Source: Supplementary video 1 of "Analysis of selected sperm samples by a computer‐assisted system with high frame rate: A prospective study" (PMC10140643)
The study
The authors take semen from men attending an infertility clinic, select sperm by density gradient centrifugation (45% and 90% layers, then a wash), and measure concentration, motility and progressive motility both by eye under a microscope and with a computer-assisted sperm analysis system running at 85 frames per second.

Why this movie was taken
It is one of two example recordings of selected sperm from different fields or samples, made to show what an observer has to assess. Live human sperm, 5 µl of suspension in a disposable counting chamber kept at 37 °C, autofocused and recorded by the system. Single greyscale panel; no fluorescent marker or stain is mentioned, and the optical contrast method is not stated. No track overlay is visible in the two frames checked. The paper says small impurities can also be present. 123 frames; no clock or scale bar is visible, and the true interval between the frames of this file is not stated (the system analyses at 85 Hz).

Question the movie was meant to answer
How do the selected sperm move in this recording, and could they be counted by eye?

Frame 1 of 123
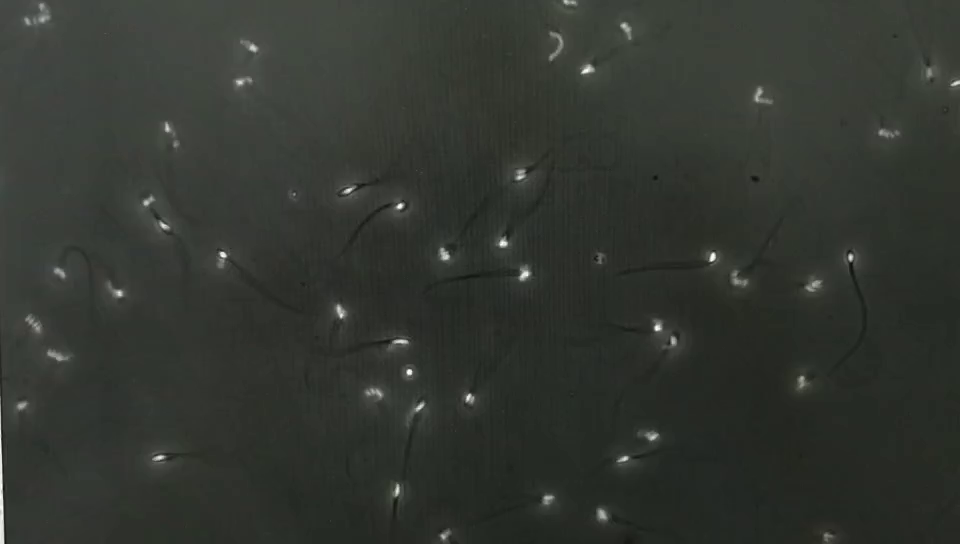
These are live human sperm, each a cell built to carry a haploid nucleus. The compact head holds condensed DNA under an acrosomal cap, the midpiece carries mitochondria, and a long flagellum drives the cell. In the flagellum, dynein motors powered by ATP slide the axoneme's microtubules, and the sliding becomes bending waves that push the cell head first. Density gradient selection generally enriches for dense, mature, motile sperm. The recording asks how these cells swim at 37 °C, and whether an observer could count them while they move.

Roughly 45 heads are spread through the field, mostly as separate cells without obvious clumping. Heads are bright and flagella dark and thin, many of them gently curved, as expected of a bending tail. Heads point in many directions, so no shared heading is apparent.

The heads differ in how they are caught. Several are single, crisp ovals with a clear tail, which could be slow cells or fast ones caught at a momentary pause in their side-to-side swing; one frame cannot say which. Others appear as combs or zigzags of repeated heads, probably successive positions of one swinging cell blended into one frame. These repeats could inflate a count by eye. A few round, tailless bodies are probably debris or other cells, though a sperm seen end-on is possible.

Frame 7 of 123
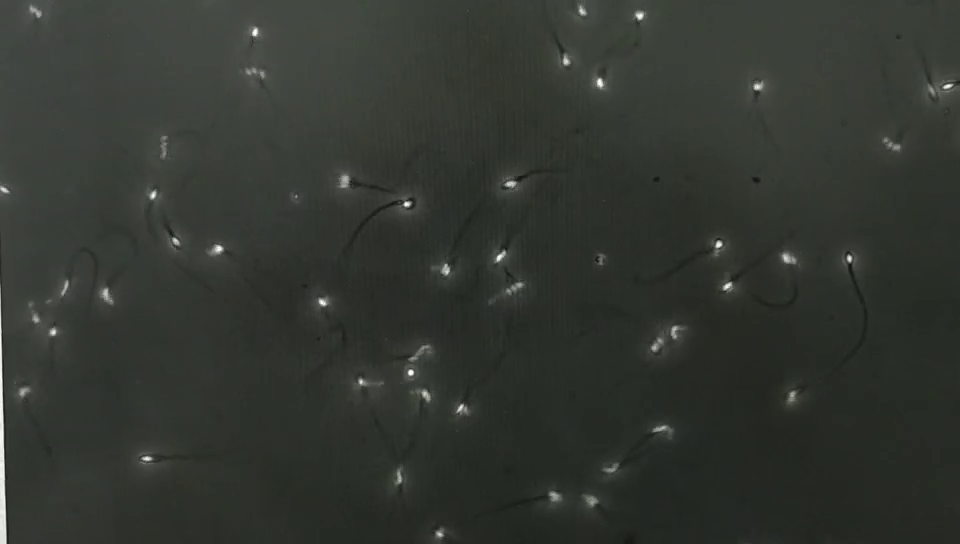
Most of these sperm are swimming actively, but along short, independent paths. Heads shift by roughly one to two head lengths, with tails trailing and headings differing between neighbours, as expected of cells each driven by its own flagellum. One low in the field advances almost straight, head first. Near the centre, a cell with a long, nearly straight tail swings its head around sharply while gaining little distance, so vigorous beating need not mean progress; probably its bending has become asymmetric.

A cell beside the round body goes from a crisp oval to a zigzag of repeated heads, so a crisp head does not mark a slow cell. The uneven frame steps also prevent a speed estimate.

One sperm on the far side stays put with its flagellum fixed in the same curve, so it appears immotile, though not necessarily dead. The round, tailless body also stays still, supporting debris or a non-sperm cell.

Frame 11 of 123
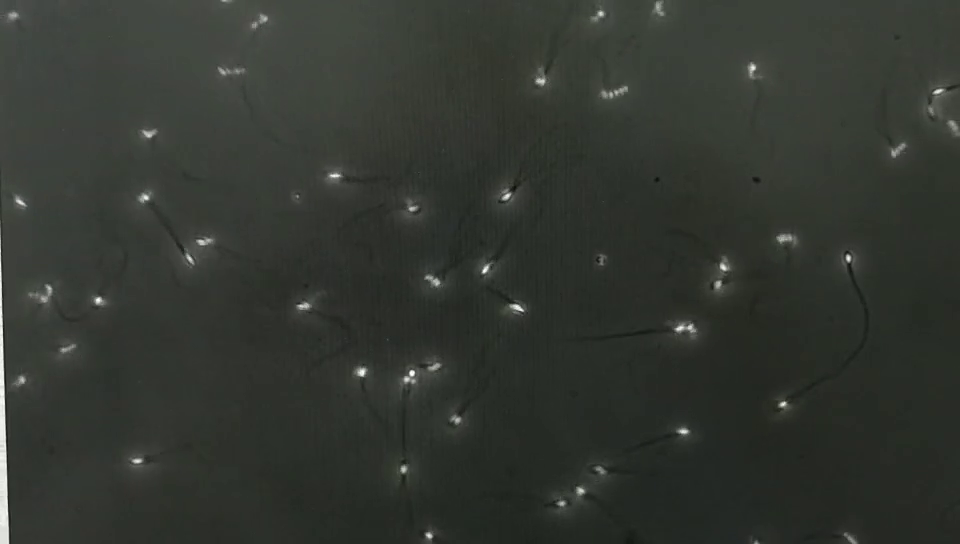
The sperm keep swimming independently, and the contrast between cells that make ground and cells that mostly swing is clearer. The straight swimmer low in the field advances about another head length head first. A cell near the centre sweeps its head to one side and back while gaining little distance, probably because its flagellum bends more strongly one way. In the upper field, two neighbours swap appearance as one comb of heads becomes a compact head and the other does the reverse, supporting blended frames over a difference between cells.

Crossing cells now challenge counting by eye. Two adjacent swimmers on the far side become one cluster with one clear tail; overlap or loss from focus could explain this. Nearby, the immotile sperm keeps its fixed curve, but its tail now appears continuous with a moving neighbour's, probably by overlap rather than attachment. Another swimmer reaches the motionless round body without visibly displacing it.

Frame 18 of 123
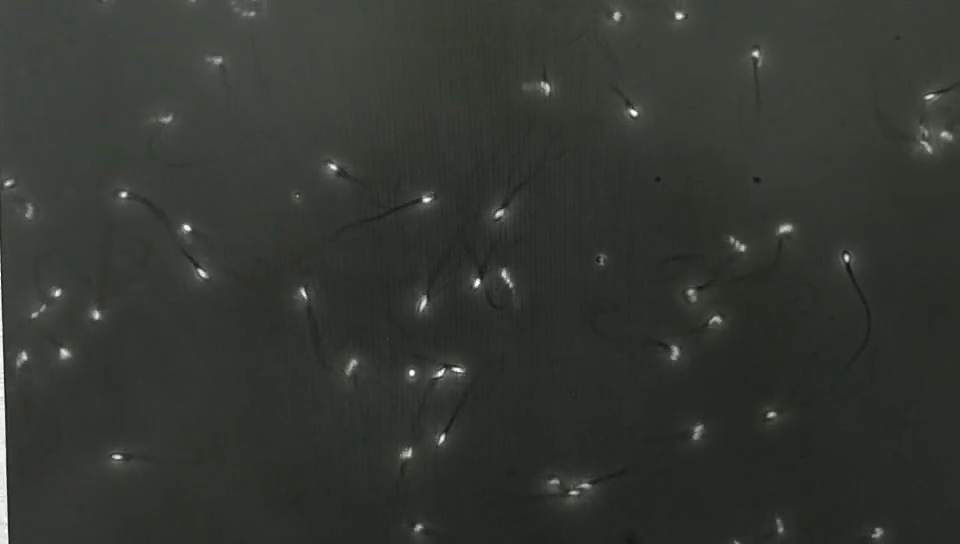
The sperm keep steering independently, and one cell near the centre shows how flagellar shape sets direction. It first holds a crisp head on a straight tail, then swings into a smear of repeated heads as its tail curls into a hook, and it now heads roughly back the way it came. A strong bend to one side probably turned it. In other work calcium entry promotes such asymmetric bending, but one turn cannot establish hyperactivation.

Two earlier ambiguities resolve as crossings. The far-side cluster separates into two swimmers, favouring overlap over loss of focus, and the neighbour that seemed joined to the immotile sperm moves away, leaving that fixed curve behind. The swimmer at the round body also slides past without sticking. Near the bottom, three sperm now converge with overlapping tails, so a count by eye depends on following cells through such encounters. The straight swimmer low in the field gains almost two head lengths.

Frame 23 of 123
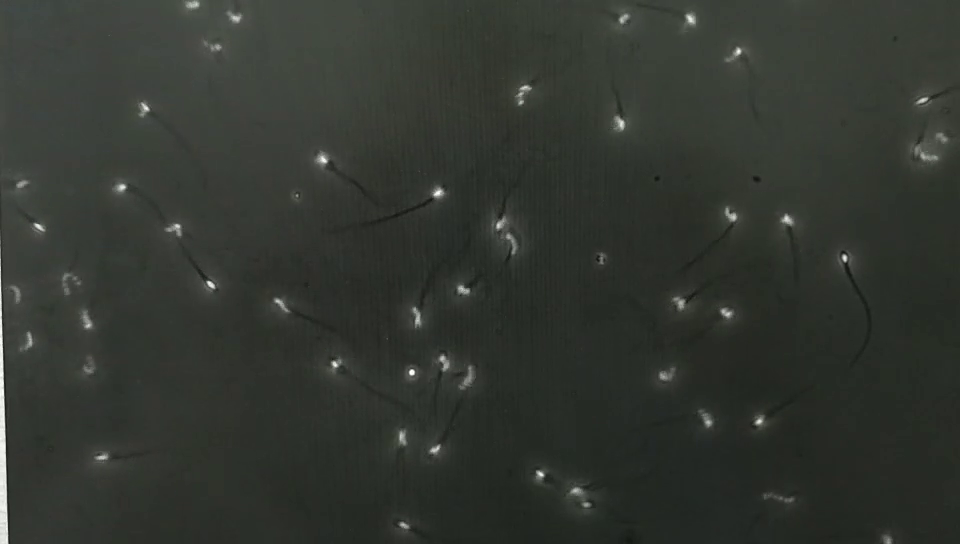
The sperm that had bent its tail into a hook near the centre has come out of its turn and swum about two head lengths, its tail now trailing. It arrives almost head to head with a neighbour, without evidence yet of sticking. A curve that opens this soon fits brief steering better than a sustained hyperactivated beat, though the record is short. The neighbour does the opposite: its tail sweeps to one side, forms a crook at its far end and swings back, while its head mostly pivots in place. Bending waves are clearly running along that flagellum, yet they yield little progress.

Near the bottom, one of the three converging sperm pulls ahead while two remain overlapped, so that meeting was at least partly a crossing. Far-side swimmers again merge into one arc of heads, so counting still depends on following them. The straight swimmer gains about another head length, and the immotile sperm keeps its fixed curve.

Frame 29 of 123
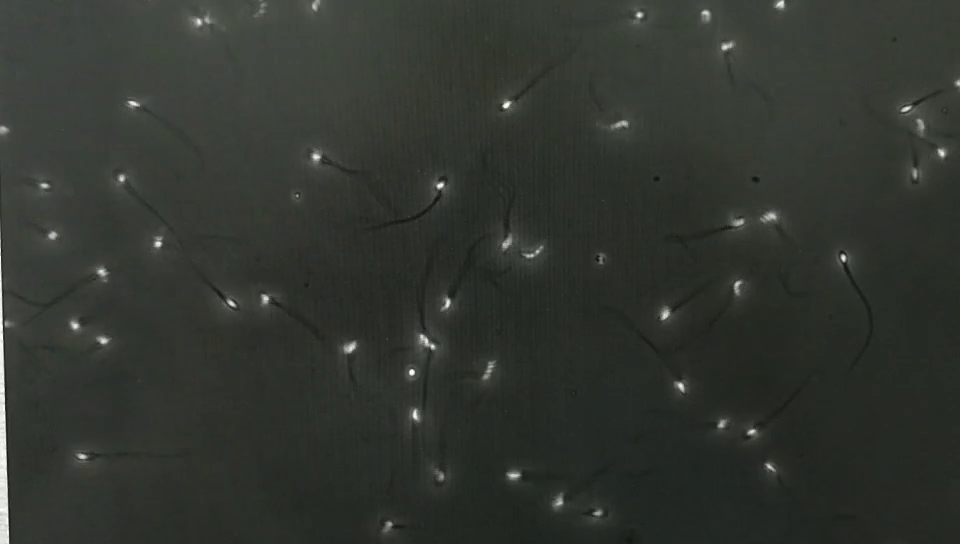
Several sperm redirect themselves over this short stretch, and turning goes with a curled flagellum. The swimmer that had met its neighbour head to head does not stick: its head swings aside, its tail curls into an arc behind it, and it leaves on a new heading. Contact may have deflected it, but another cell farther across turns without an obvious partner, then advances with a long, straight tail trailing. Asymmetric bending therefore probably steers both, with straighter travel resuming as the curve relaxes.

A third sperm sweeps against the round body, then pulls away alongside it and crosses an oncoming cell. The body stays put, and the sperm shows no lasting attachment.

The three sperm near the bottom have now separated into distinct heads, confirming a crossing. The arc of heads at the upper far edge also resolves into separate cells; these were already distinct before they overlapped, so crossing rather than a miscount or a new arrival explains the arc. The straight swimmer again gains one to two head lengths, while the immotile sperm keeps its curve.

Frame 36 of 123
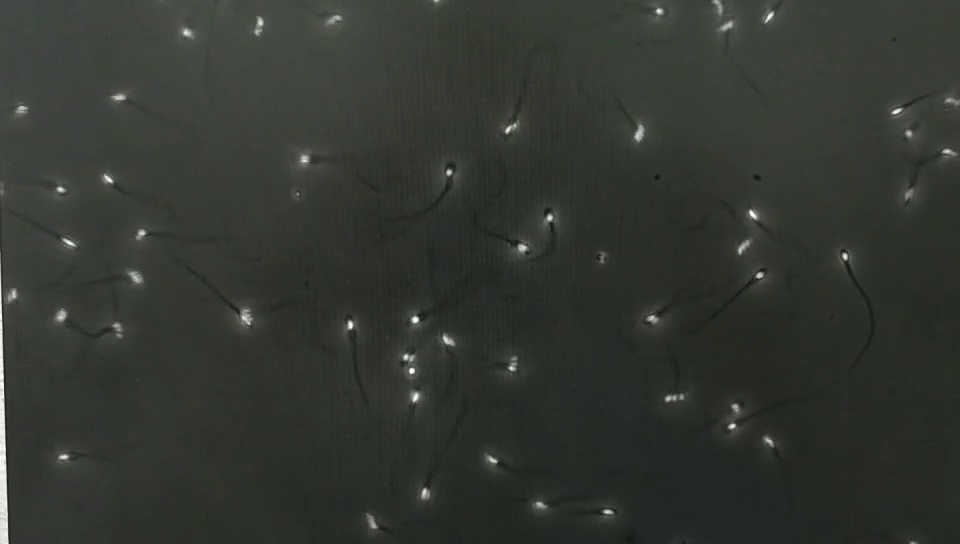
Turning now dominates the centre of the field, and progress there depends on how long each bend lasts. The swimmer leaving the head-to-head encounter swings through a tight curve and heads away almost at right angles, its tail still bowed behind it. Its neighbour keeps beating but mostly pivots, gaining about one head length. A sperm just above the round body sets off in a zigzag, then swings around so that its tail trails the opposite way; farther across, another hooks its tail and turns with almost no net gain. Separate cells turning without sustained contact favour flagellar steering over collision as the main cause.

One sperm holds much the same tail arc yet creeps about one head length forward, probably a weak swimmer, since the immotile cell has not drifted with it.

Counting stays difficult: two swimmers meet head-on as one bright cluster with tails on opposite sides, and elsewhere two heads appear to share a single tail, probably through overlap.

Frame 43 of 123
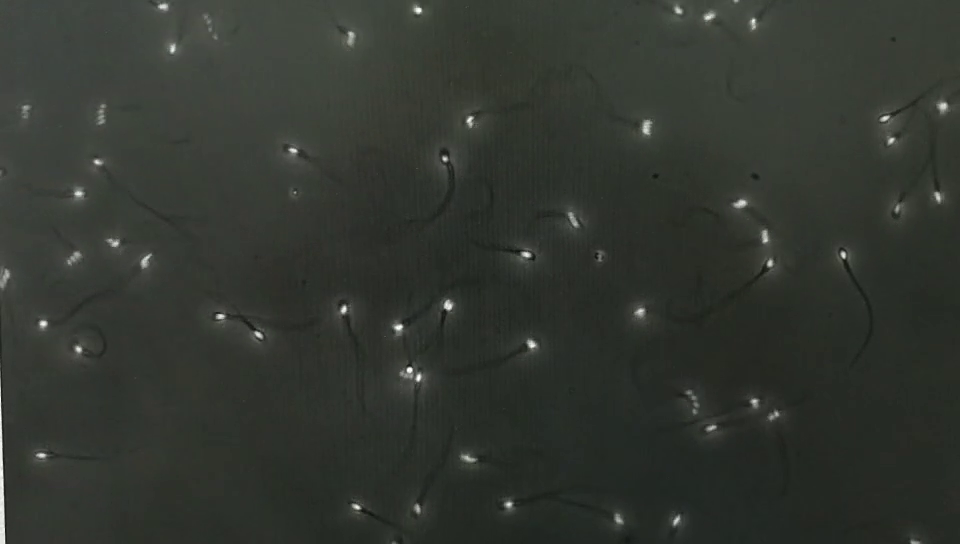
One sperm on the near side bends its flagellum into an almost closed ring, the tightest curve so far. Its head first sweeps through an arc, then stays nearly in place while the ring persists to the end of this interval. Such quick onset in a moving cell suggests active, one-sided dynein-driven bending rather than a fixed coiled tail. It outlasts the sweep itself, but whether it will relax like the earlier hooks or mark a sustained asymmetric beat is unclear.

The cell that seemed to share this sperm's tail swims off with its own, confirming overlap. The two swimmers that met head-on also pass, keeping roughly their original headings, so this close encounter caused no lasting attachment or reversal.

Elsewhere, a sperm in the upper field swings from a hooked tail onto a new course, while the straight swimmer gains about two head lengths. The weak swimmer creeps forward again; the immotile cell keeps its curve.

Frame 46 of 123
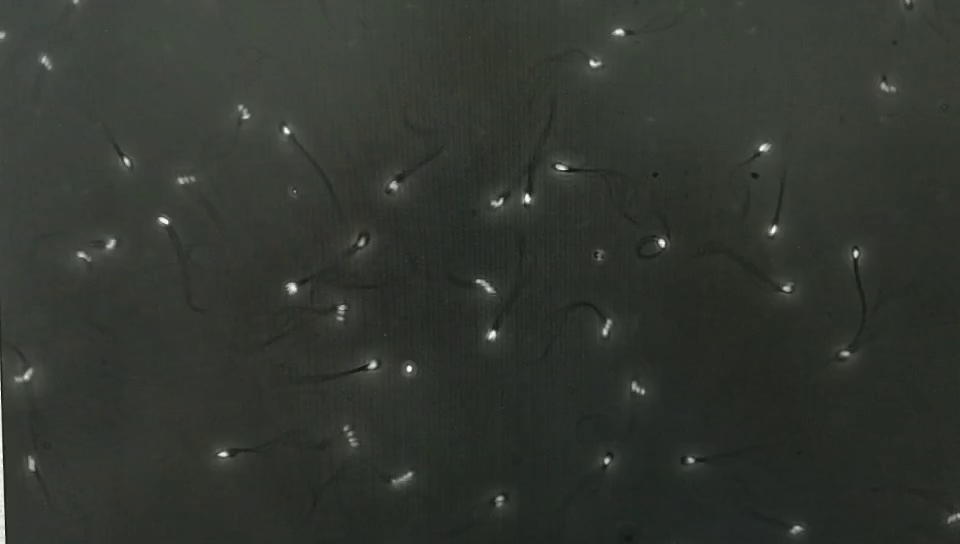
Nearly every motile sperm is in a new place at once, which is too abrupt for swimming. Up to the break they only pivot or creep by less than about a head length, and the new arrangement already shows faintly through the old one, so the recording jumps here to another moment. The chamber appears to be the same: the round bodies and dark specks stay put while the cells around them rearrange, as expected of self-propelled sperm rather than bulk flow. Individual identities, including the straight swimmer's, are lost.

Up to the break, two sperm flank the round body near the centre, one of them having slid to its far edge, so it was not held fast there. Both are gone after the jump, which says nothing about whether either would have stuck. The near-side sperm keeps its ringed tail until the break; another cell near mid-field now shows a similar ring, but I cannot tell whether it is the same one.

The supposedly immotile sperm has shifted about one head length relative to the round bodies, with a shallower tail curve. Calling its flagellum fixed was too strong: it may beat weakly, or a neighbour now touching its tail may have nudged it. Counting by following cells fails across this gap.

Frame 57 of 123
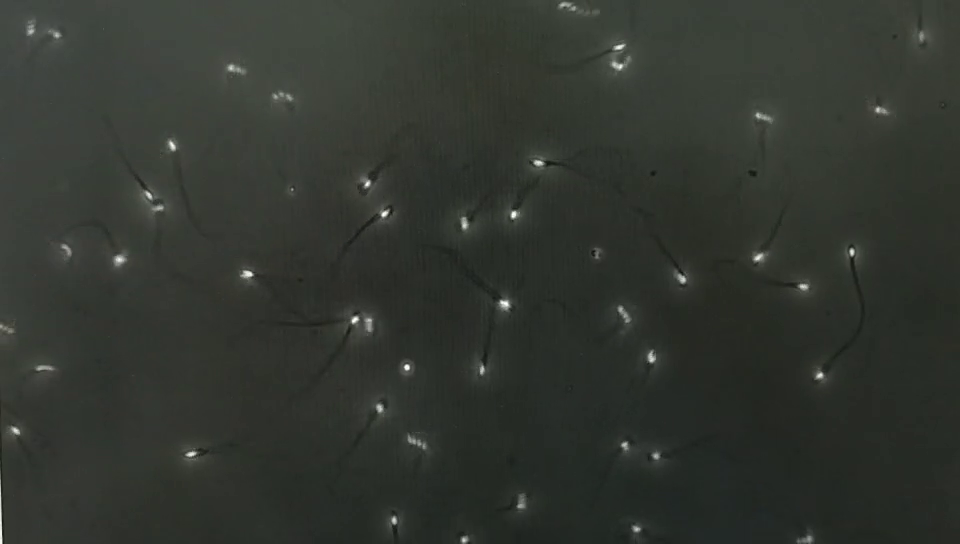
The sperm can be followed continuously again, and the ringed tail near mid-field proves to be a transient bend. The ring opens early in this interval, the cell advances, then turns onto a new course, ending with its flagellum long and gently curved behind it. An axoneme that unwinds this readily was being bent actively, not held in a fixed coil, probably by dynein pulling unevenly on its two sides.

Beside the bright round body, a sperm swings from heading toward it onto a course almost at right angles, with a kinked tail, then merges with a neighbour and separates again. Near the centre, another flagellum bends into a U while its head mostly pivots, then straightens.

Steadier swimmers coexist with these: one low on the near side gains about two head lengths, head first. The supposedly immotile sperm keeps its curve and shifts only a small fraction of a head length. The neighbour's head moves outward by about two head lengths yet still lies at the far end of that tail, so neither a passive nudge nor weak beating can be excluded.

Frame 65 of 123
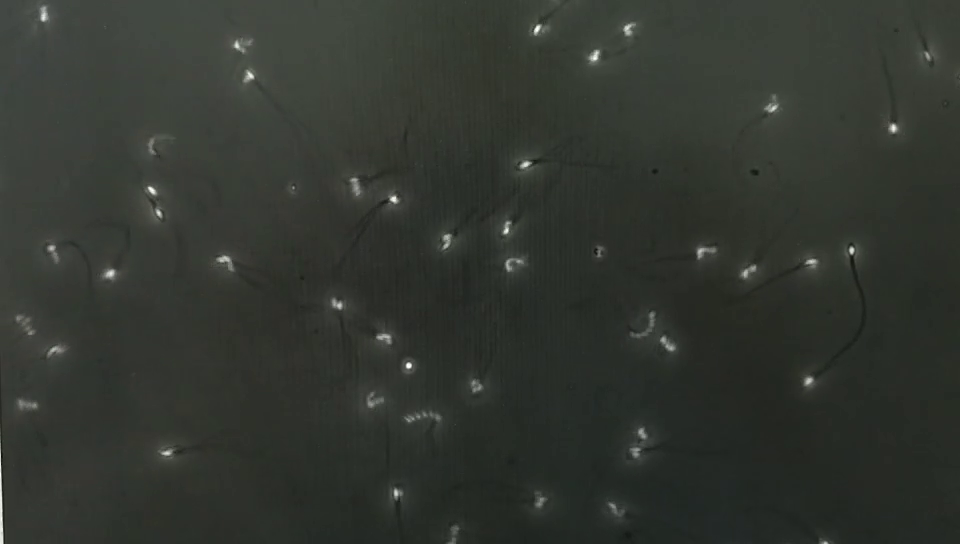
The swimming direction of these sperm is still being set mainly by short-lived flagellar bends. Just below mid-field, the cell whose tail trailed upward swings its head through a comb of positions, then advances upward about two head lengths, largely reversing course. A sperm farther across instead sweeps its head through repeated arcs, briefly trails a straight tail, then swings again with little net gain. Both turn clear of other heads, so uneven dynein-driven bending probably steers them better than collision would; the arcs alone cannot establish hyperactivation.

The overlapped pair beside the bright round body separates onto different courses, confirming a crossing. The low near-side sperm again gains about two head lengths, its tail trailing nearly straight.

The supposedly immotile cell keeps its curve. Its neighbour's head still lies at the far end of the tail, creeping only about one head length, so a count by eye could still join the two cells.

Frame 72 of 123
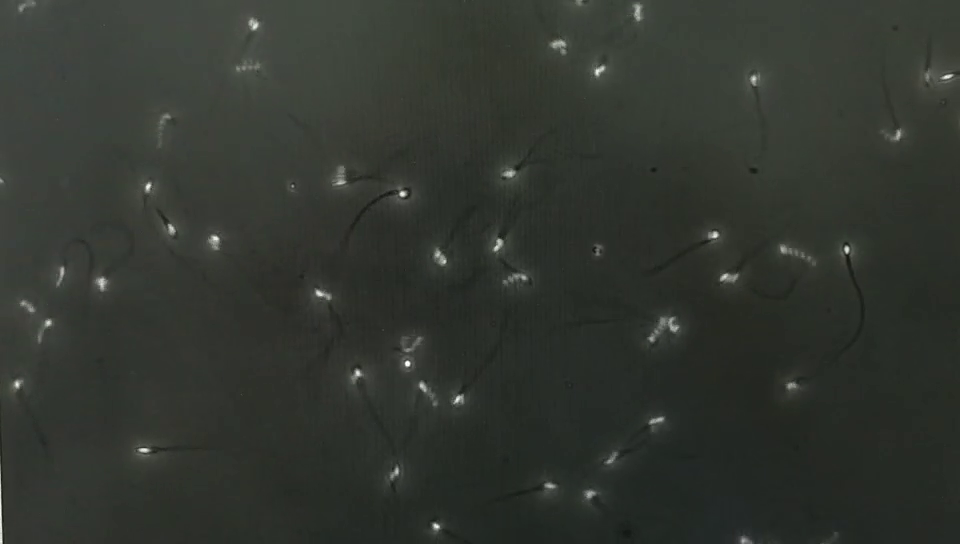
The same movements now come round again: from about frame 68 the sperm match the opening of this recording cell for cell, bends and headings included. The clip is therefore probably repeating, so the jump at frame 46 was probably its restart, and what follows is a second look at the same events rather than independent support.

Within it, these sperm alternate between short runs on a nearly straight tail and turns. Near the centre, one swings its head, trails a straight flagellum sideways, then bends and points obliquely downward, ending in another swing with only about a head length gained. Another runs straight to the upper edge of the bright round body, then sweeps its head through an arc there. The first turns away from visible contact; for the second, the obstacle may contribute, though the body stays put.

Not every strong bend is brief. On the near side, a sperm keeps its tail arched as its head turns downward, creeping about one head length. This suggests a more lasting asymmetry of dynein-driven sliding, but cannot establish hyperactivation. The low near-side swimmer, straight-tailed, gains one to two head lengths.

For counting, two lower sperm swim apart with overlapping tails, resembling one two-headed cell. The immotile cell keeps its curve as its neighbour edges away, supporting separate cells.

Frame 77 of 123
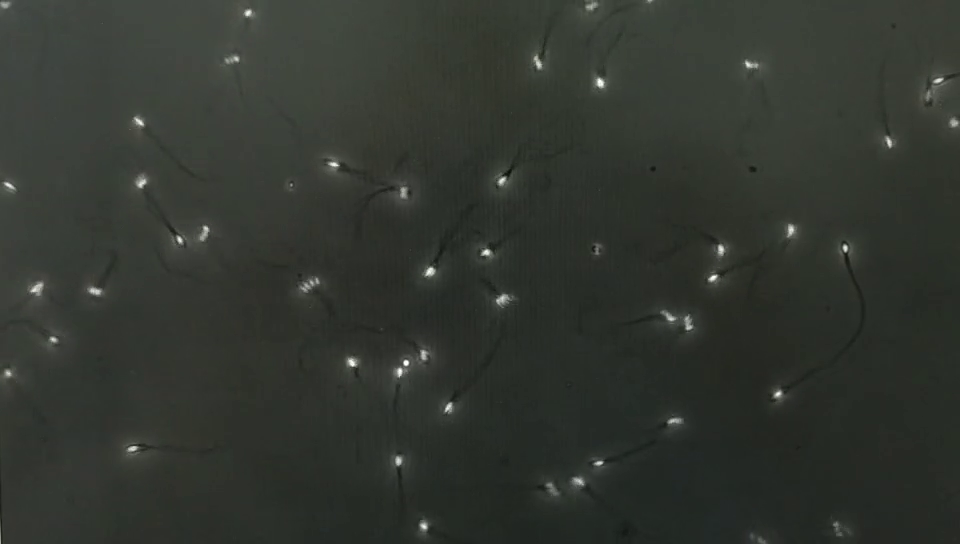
The round body near mid-field shows how a sperm behaves at an obstacle it does not bind. The cell above it sweeps over the upper edge with its tail trailing, while another approaches from below, swings its head and ends touching the body. Neither dislodges it; this is the arrival I described at frame 11, seen again.

Elsewhere bends keep relaxing. A far-side flagellum opens from a loop as its cell advances about one head length, and an upper near-side sperm sweeps its head, then trails a straight tail. The near-side arch I read as lasting has probably also opened, so the asymmetry was brief. Another sperm holds its head and tail arc almost still, then shifts both in the last frame, so brief stillness cannot prove immotility; the cell with the fixed curve has held far longer.

The low near-side swimmer gains about one head length. Two far-side sperm now overlap tails like one two-headed cell, another hazard for counting.

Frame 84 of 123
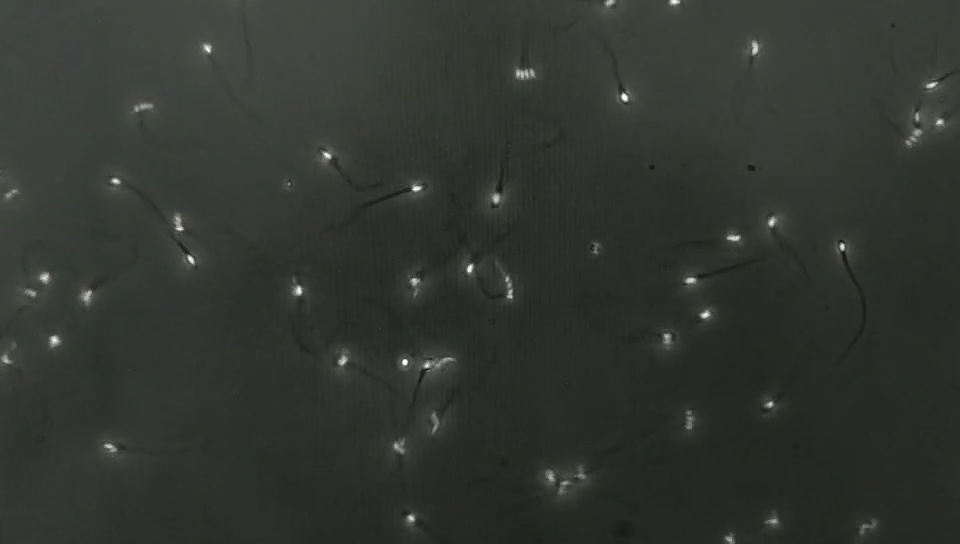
The sperm that approached the round body from below does not bind it. It swings past the edge and ends clear of the body, its tail trailing downward, as it did on the first pass at frames 11 to 18; the body again stays put.

Near the centre, another sperm calms from a head swing to a crisp head on a straight flagellum and hardly moves while neighbours travel. Its tail then bows into a U and its head sweeps to one side. Its motor was therefore probably beating weakly, or working against a restraint, rather than switched off. The tail seems to end at a neighbour's head throughout; overlap is likeliest, but brief adhesion would also explain the pause.

Two swimmers whose heads merge farther across separate on different courses. The immotile cell keeps its curve, and a gap has opened between the end of its tail and its neighbour, whose own faint tail trails back toward it, strengthening the case for two cells. The low near-side swimmer gains one to two head lengths.

